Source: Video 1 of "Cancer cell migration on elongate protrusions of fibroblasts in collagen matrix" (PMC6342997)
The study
The authors culture human cancer cell lines together with human fibroblasts, on flat dishes (2D) and in collagen gel (3D), film them, and test how the two cell types interact and which molecules are involved.

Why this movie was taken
It is part of the basic description of the 2D co-culture, without any blocking treatment, and is the reference for a later movie with a function-blocking antibody. WI-38 human fetal lung fibroblasts (unlabelled, seen only in phase contrast) were grown for 3 days to semi-confluence in a 35-mm dish. Panc-1 human pancreatic adenocarcinoma cells carrying GFP (green; it only marks the cancer cells and does not report any activity) were then added. Single panel: phase contrast overlaid with the GFP signal, one image every 5 min; the printed clock runs from 0h00m to 2h00m. Open arrows mark two cancer cells that are followed. Scale bar 50 µm (the unit is garbled in the supplement).

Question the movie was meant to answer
What do the cancer cells do after being added to the fibroblast culture, in shape, position and contact with the fibroblasts, and when?

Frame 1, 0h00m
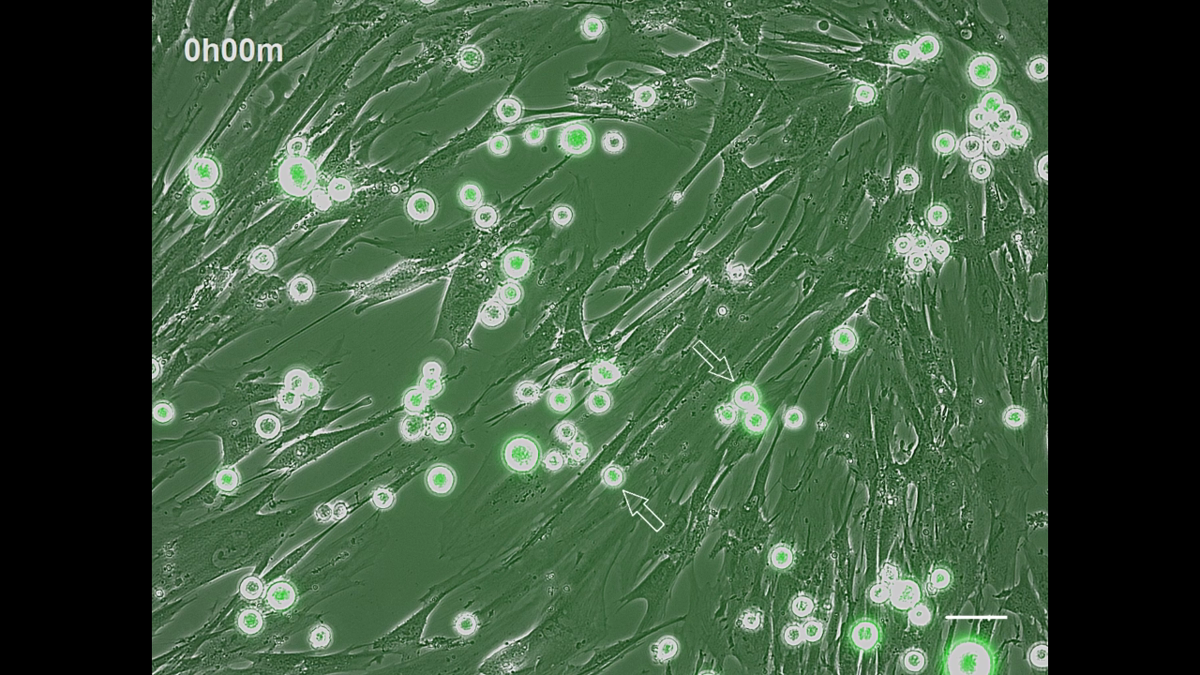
Panc-1 carcinoma cells have just settled onto a living layer of WI-38 fibroblasts, and almost all are still in their suspension state. They are round and phase-bright, with smooth outlines and no evident spreading, as expected when cortical actomyosin tension holds a detached cell in a ball and adhesions are few or weak. They sit singly or in clumps of two to several cells. GFP brightness varies from cell to cell, which says only how much marker each carries.

The fibroblasts, by contrast, are firmly spread: long, flat spindles, locally aligned in parallel, with thin processes bordering bare gaps. Fibroblasts like these normally anchor through integrins and deposit fibronectin and collagen, so a newcomer can meet three surfaces here: a fibroblast's upper membrane, its matrix, or exposed dish, probably coated with serum proteins. Cancer cells lie over both fibroblasts and gaps; the two arrowed cells, one in a small clump and one alone, lie over fibroblast-covered areas.

The experiment asks how the cancer cells leave this rounded state: whether they attach, flatten or elongate, stay on top or move between or beneath fibroblasts, and how soon. A single image cannot show whether contacts are already adhesive.

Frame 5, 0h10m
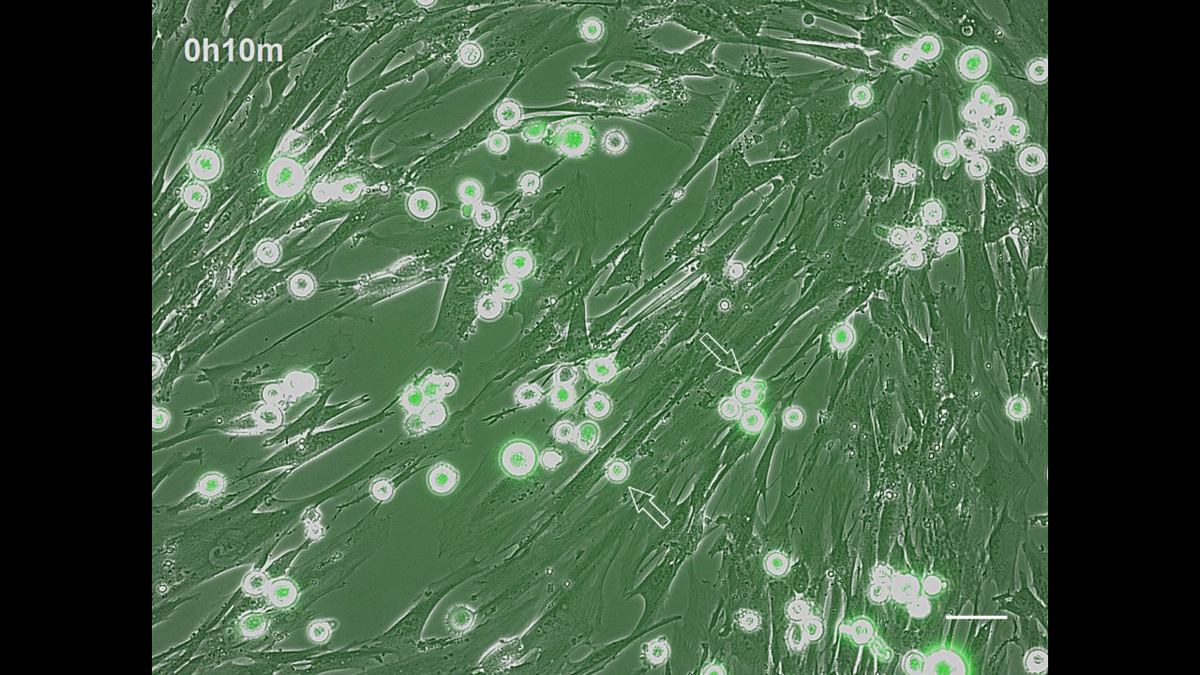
Over these ten minutes most Panc-1 cells are still held as balls, but a few already give way. By 0h10m at least three, all lying over fibroblasts, start to flatten: a small cell touching the largest upper-left one, a cell on the fibroblast bordering the upper gap, and one of the lower-left trio. Their halos fade and two lengthen, suggesting that adhesion is overcoming cortical tension within minutes of contact.

Others only deform. The upper arrowed cell has GFP-filled lobes at its margin, and a bright cell near the scale bar has sprouted several. These are probably blebs or first protrusions, which would let a cell probe the surface. The lower arrowed cell stays round and barely shifts.

Several groups rearrange. The loose chain beside the left-hand gap draws into a compact clump, probably as cell-cell adhesion enlarges contacts, though rolling or tugging by fibroblasts could contribute. One still-round cell moves nearly 40 µm, mostly within the last five minutes, too fast for ordinary crawling, so it was probably weakly attached and carried along.

The fibroblasts remain spread and remodel their thin edges; no general retreat is visible.

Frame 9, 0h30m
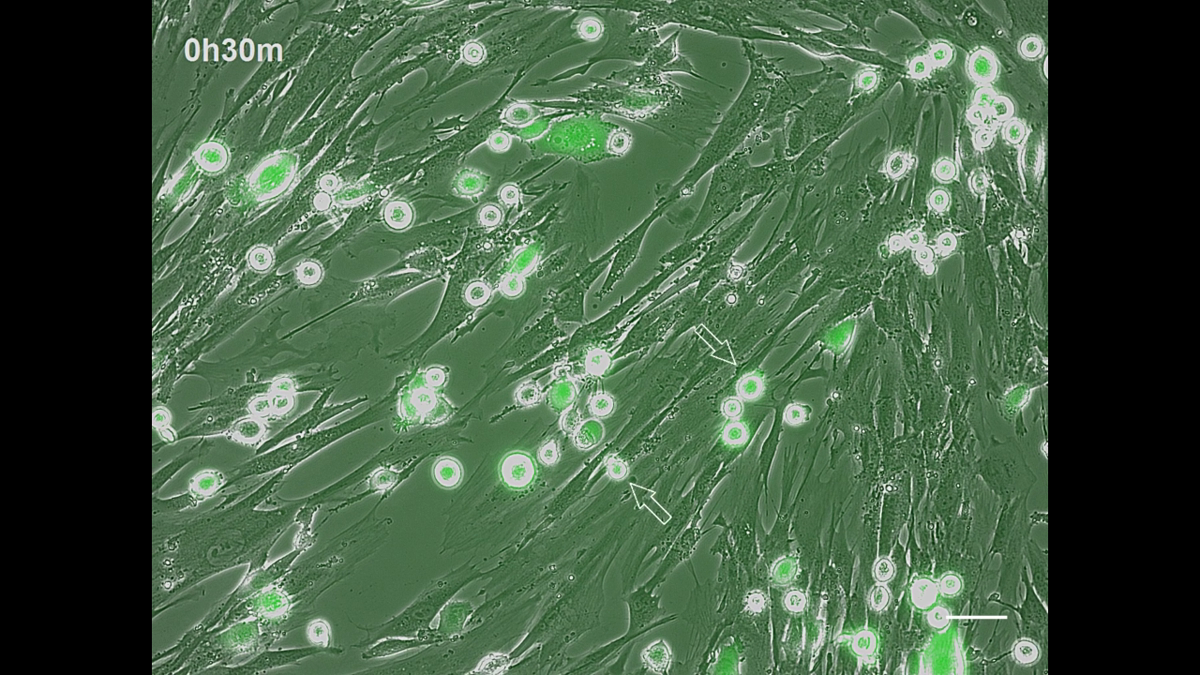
A minority of Panc-1 cells now complete the change from ball to spread cell, while most remain round. The cells that began to flatten over fibroblasts lie thin by 0h15m–0h20m. The large cell beside the upper gap puts out a thin skirt by 0h15m and flattens by 0h20m, widening to roughly twice its diameter. Adhesion and actin-driven protrusion are probably overcoming cortical tension, with integrins as likely anchors. In the clump by the left-hand gap, cells fan out with spiky GFP-filled edges beneath still-round neighbours. No fibroblast is visible under them, so a fibroblast may not be needed, although matrix or a very thin lamella could lie there.

Where fibroblasts are aligned, several cells elongate along them, including the large upper-left cell and one from the short chain near the centre. Contact guidance by fibroblasts or their matrix is likely, though confinement could contribute. Whether cells lie above, between or beneath fibroblasts is unresolved.

Both arrowed cells stay round but are not quiet. The upper one withdraws its lobes by 0h15m and forms new ones at 0h25m, when the lower one also bulges toward a neighbouring fibroblast. Such cycling favours blebbing. The upper cell's clump has loosened into a chain.

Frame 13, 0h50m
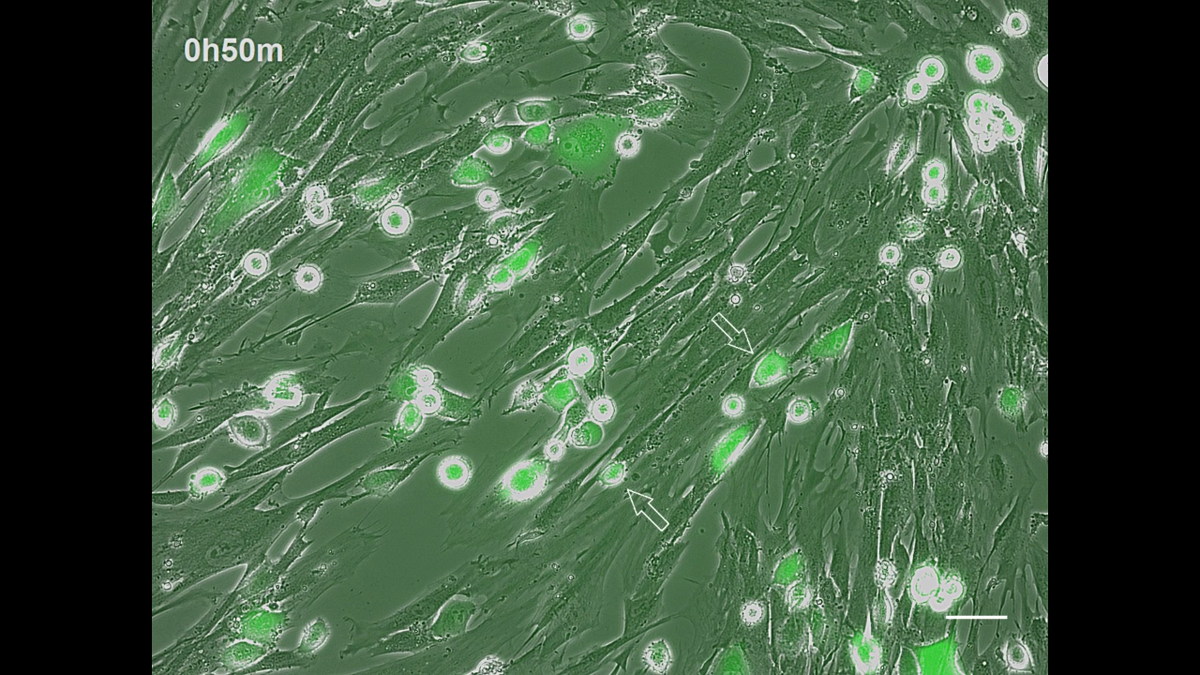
Spreading now reaches many more Panc-1 cells, including both arrowed ones, and by 0h50m the phase halo summed over the field has fallen to about half its early level. The upper arrowed cell turns from ball to oval by 0h40m, then to a flat, angular shape with short thin spikes at its margin by 0h50m. It shifts about 25 µm along the fibroblast axis, away from its round neighbour, while the third cell of that chain stretches into a spindle. Traction on the new substrate probably overcomes weak cancer-cell contacts, though fibroblast pulling could help. The lower arrowed cell keeps a GFP-filled lobe on one side until 0h45m, then lacks it as the body becomes oval by 0h50m, so it begins to polarize without leaving its place.

At the upper left, a round cell becomes a spindle within about 15 minutes, and its large neighbour loses its halo and thins into a long sheet. Both follow the local fibroblasts, strengthening the case for guidance; the cell beside the upper gap stays broad. Lost halos indicate thinning but cannot distinguish spreading on top from insertion between or beneath fibroblasts.

Many cells, especially in the upper-right cluster, remain round, probably through slower adhesion or because they rest on other cancer cells.

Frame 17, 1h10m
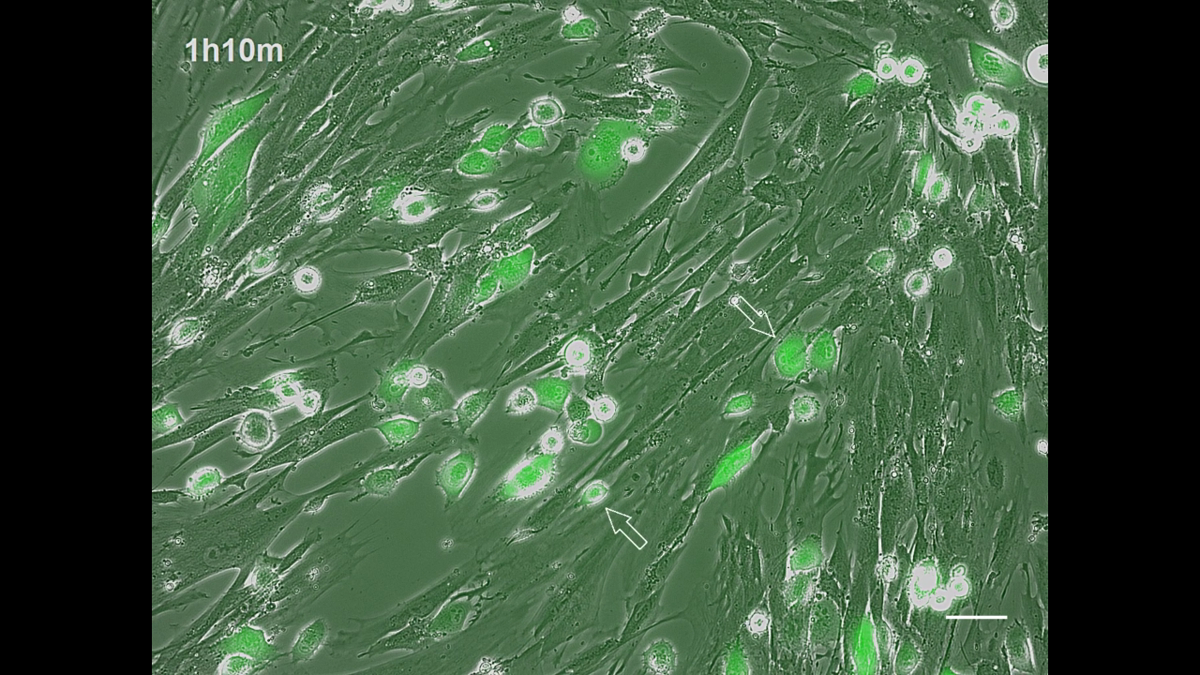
Spreading becomes the commoner state for Panc-1 cells, and it can be abrupt once it starts. In the clump by the left-hand gap, a round cell collapses into a thin sheet between 1h00m and 1h05m as its neighbours spread apart. A single round cell at the left loses its halo and begins to lengthen along a fibroblast between 1h05m and 1h10m. Such speed suggests a switch from cortical tension to adhesion-backed protrusion, after a lag that differs between cells; other cancer lines also spread fastest in their first minutes [PMC6310885].

The upper arrowed cell flattens and broadens while moving 15–20 µm along the fibroblasts. It meets a spread cancer cell that shortens from a spindle, and the two lie side by side by 1h05m. Weakened contacts therefore do not mean the cells only disperse. Cadherins could hold this pair, but that is untested, and PANC-1 cells express little E-cadherin [PMC6659675].

The lower arrowed cell rounds up again around 1h00m, yet travels about 25 µm the opposite way along the same axis, over 1 µm/min. A thin pointed process extends from its leading end at 1h05m, so crawling is likely although the body is still compact; fibroblast transport may add to it. Insertion beneath fibroblasts remains unproven.

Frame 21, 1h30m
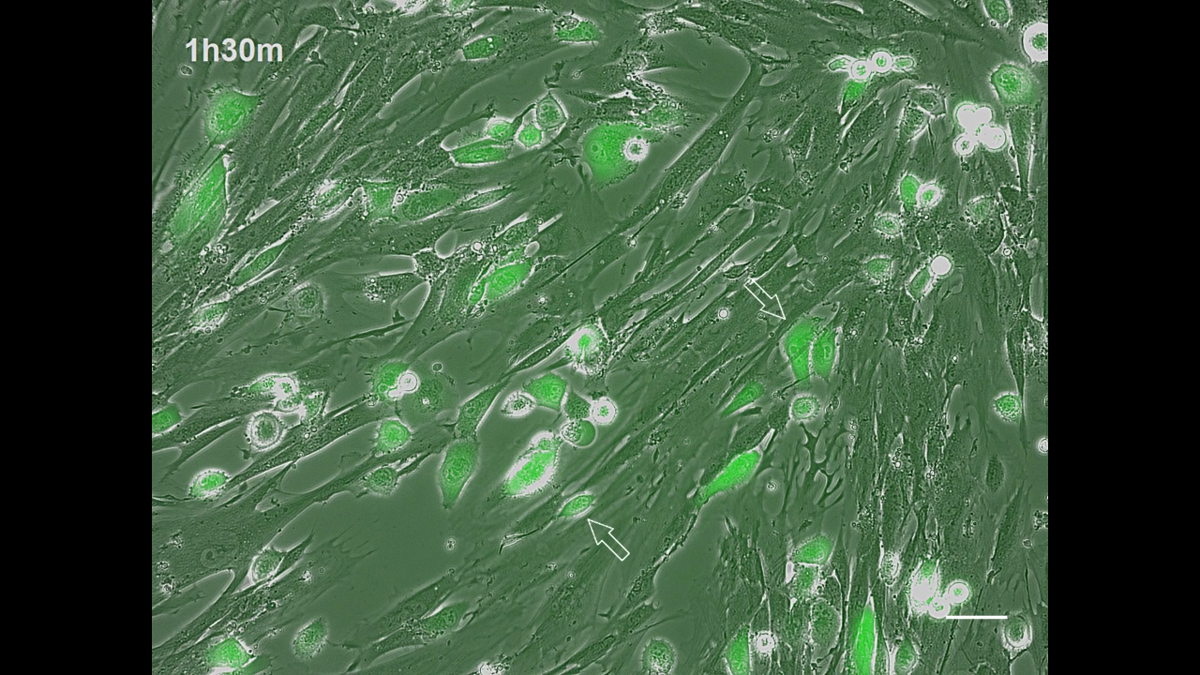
The lower arrowed Panc-1 cell now leaves its compact state: it draws out by 1h15m and has lost most of its halo by 1h20m, becoming a small spindle along the fibroblasts with a pointed front. It advances about 15 µm further along the same axis, no faster than when compact, so shape and speed are not tightly coupled in this cell. The polarized shape makes active, adhesion-backed migration more likely, though fibroblasts may still carry it.

Other late cells follow. A single round cell on the left flattens abruptly into a broad disc between 1h20m and 1h25m, while an upper-left ball thins into a spindle by 1h20m, so the lag before spreading still varies widely.

The upper arrowed cell and its neighbour stay side by side as they lengthen together, consistent with adhesion, although a phase-bright seam persists and no junction is resolved. At the upper left, by contrast, two touching sheets pull apart and the upper one shortens, probably because traction and contraction exceed their mutual adhesion. Another spindle below the upper-right cluster shortens by 1h30m, so elongation is reversible. The cluster itself stays round, and insertion beneath fibroblasts remains unresolved.

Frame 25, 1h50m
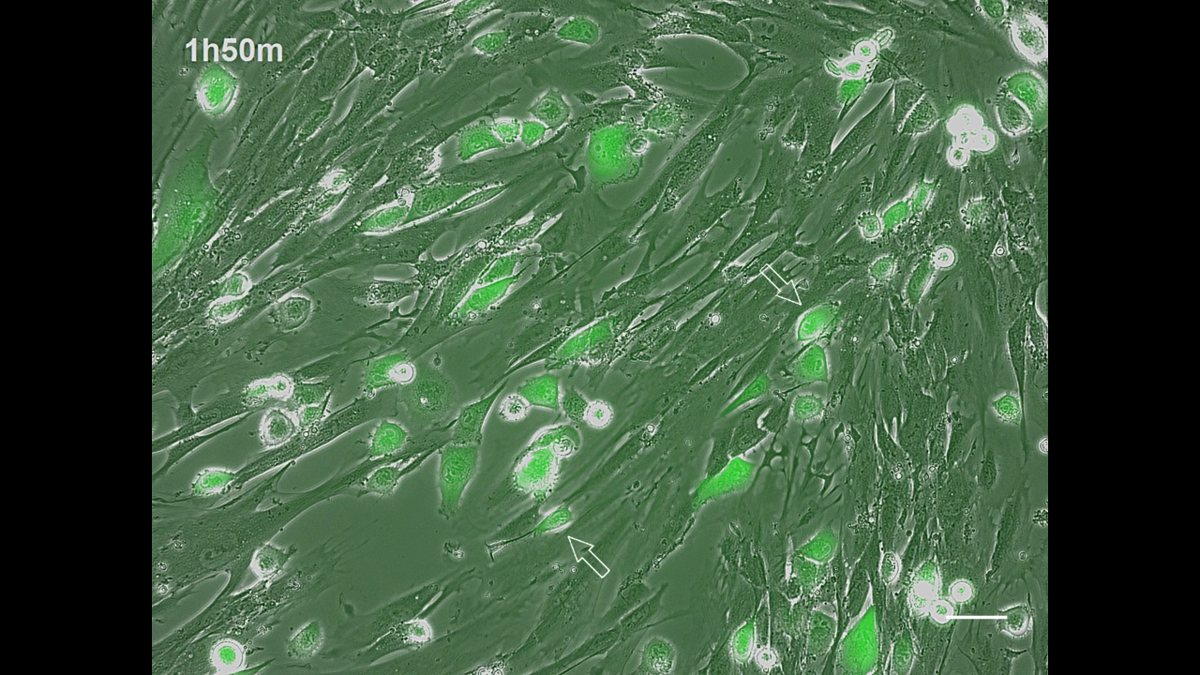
Panc-1 cells are now exchanging shapes and partners as well as spreading, so attachment is still a dynamic balance between adhesion and contractility; the summed halo no longer falls. The round cell near the centre loses its halo and becomes a spindle along the fibroblasts by 1h40m. Meanwhile, the shortened upper-left sheet and a spread cell at the lower left round up by 1h40m. Weakened adhesion with cortical contraction could explain this; mitotic rounding is possible, but no division is visible. The upper-left cell's former partner instead spreads into a broader, thinner sheet.

After 1h40m the upper arrowed cell pulls in the long rear that lay beside its neighbour, compacts and regains a halo. Its centre moves nearly 25 µm in ten minutes, partly through this retraction, while the neighbour slips about 10 µm back, turning a side-by-side pair into a tandem one. Their contact therefore seems loose enough to slide. On the left, a spindle shortens and moves along the fibroblasts until it abuts another cancer cell, so new contacts form too.

The lower arrowed cell advances steadily another 15–20 µm with a tapered front, favouring crawling over passive drift. Insertion beneath fibroblasts remains unresolved.

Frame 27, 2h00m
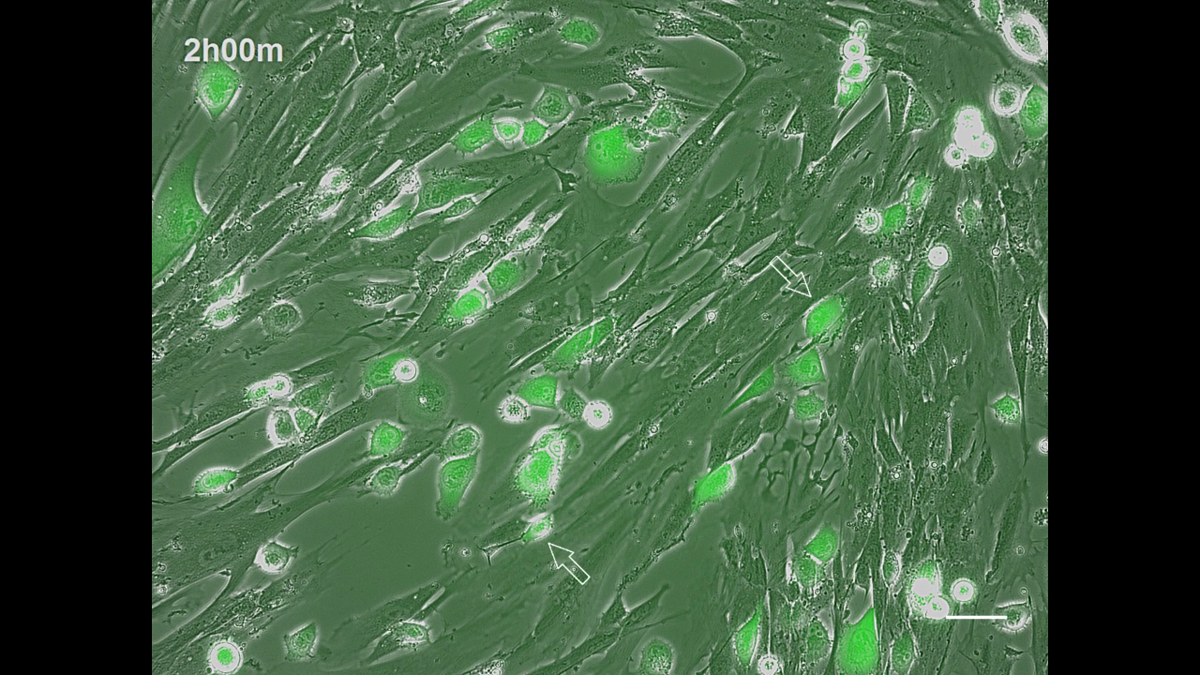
Two hours into the film, Panc-1 cells are attached enough to move but still readily give up their contacts. Just left of centre, a side-by-side pair shears apart by 1h55m into an end-to-end pair along the fibroblasts, both cells shortening into ovals. Above the lower-left gap, a spindle pulls in its long process over the same five minutes and becomes rounded beside its neighbour by 2h00m. Such retraction probably reflects contractility releasing weak adhesions. A few cells near the upper-right cluster also regain halos.

The upper arrowed cell flattens again and moves 5–10 µm onward while its partner slips back about as far, widening the gap between them; this weighs against a firm junction, at least for this pair. The lower arrowed cell travels another 20 µm or so, its fastest stretch, but shortens and brightens in phase, so it moves without staying spread; retraction of its rear may account for part of the shift.

The fibroblast layer remains largely in place. By 2h, cancer cells have spread, aligned and exchanged partners, yet many remain round, and insertion beneath fibroblasts is still unproven.

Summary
Panc-1 cells change from loosely held balls into attached, motile cells on a living WI-38 layer, as adhesion probably overcomes cortical tension. At 0h00m almost all are round. By 0h10m some bleb or protrude and the first few, over fibroblasts, start to flatten. By 0h30m a minority have spread, several elongating along the fibroblasts. The summed phase halo, a rough measure of rounding, halves by 0h50m, falls to about a third by 1h10m, when spreading is the commoner state, and is nearly level after 1h30m. Individual lags vary widely, and the switch can take under five minutes.

The upper arrowed cell blebs repeatedly, leaves its companions, spreads by 0h50m, pairs with another cancer cell by 1h05m and moves ahead of it by 1h50m. The lower one begins travelling after 0h50m while still compact, with a thin process at its front, and becomes a small spindle by 1h15m–1h20m. Net displacements are roughly 90 and 75 µm, in opposite directions along the fibroblast axis. Spreading remains reversible: from 1h30m some cells shorten or round again. The fibroblast layer stays largely in place.

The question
The movie answers this partly. For shape and position the answer is clear: cancer cells begin round (0h00m), start spreading within 10 minutes, often align with fibroblasts (0h30m, 1h10m) and can move along them, as both arrowed cells show by 2h00m. Some stay round throughout. Contact is less clear. Cancer cells lie on or against fibroblasts from the start, and alignment suggests guidance by fibroblasts or their matrix, but phase contrast cannot show when contacts become adhesive or whether cells lie above, between or beneath fibroblasts. In the companion movie with an antibody blocking integrin α5β1, most cancer cells are still round at 2h, and the halo falls only by about a fifth from its peak, so this integrin probably drives much of the spreading seen here. No culture without fibroblasts is shown, so their own contribution cannot be judged; in colorectal cancer lines, fibroblast contact induced elongation and motility [PMC4546468].

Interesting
1. The arrowed cells travel oppositely along one axis, at roughly 1 µm/min once moving. This argues against bulk drift and suggests that fibroblasts supply an axis but no preferred direction. I am moderately sure, with only two cells followed. Track many cells against local fibroblast orientation, with labelled fibroblasts to measure transport, and compare with decellularized aligned matrix.

2. The large cell beside the upper gap stays broad, shifts about 25 µm as it reshapes between 0h30m and 1h10m, then hardly moves, while several cells over aligned fibroblasts become spindles. The surface may set shape and motility, but cell size differs too, so confidence is low to moderate. Compare size-matched cells on dish, matrix and fibroblasts, using confocal sections and adhesion markers.

3. Cancer cells pair, slide and separate, and some round up again, suggesting weak contacts and unsettled contractility. The shape changes are clear but the cause is uncertain; low E-cadherin in PANC-1 [PMC6659675] would fit weak contacts, and mitotic rounding could explain some rounding. Image E- and N-cadherin with a chromatin marker, and inhibit ROCK or myosin II, checking effects on fibroblasts.

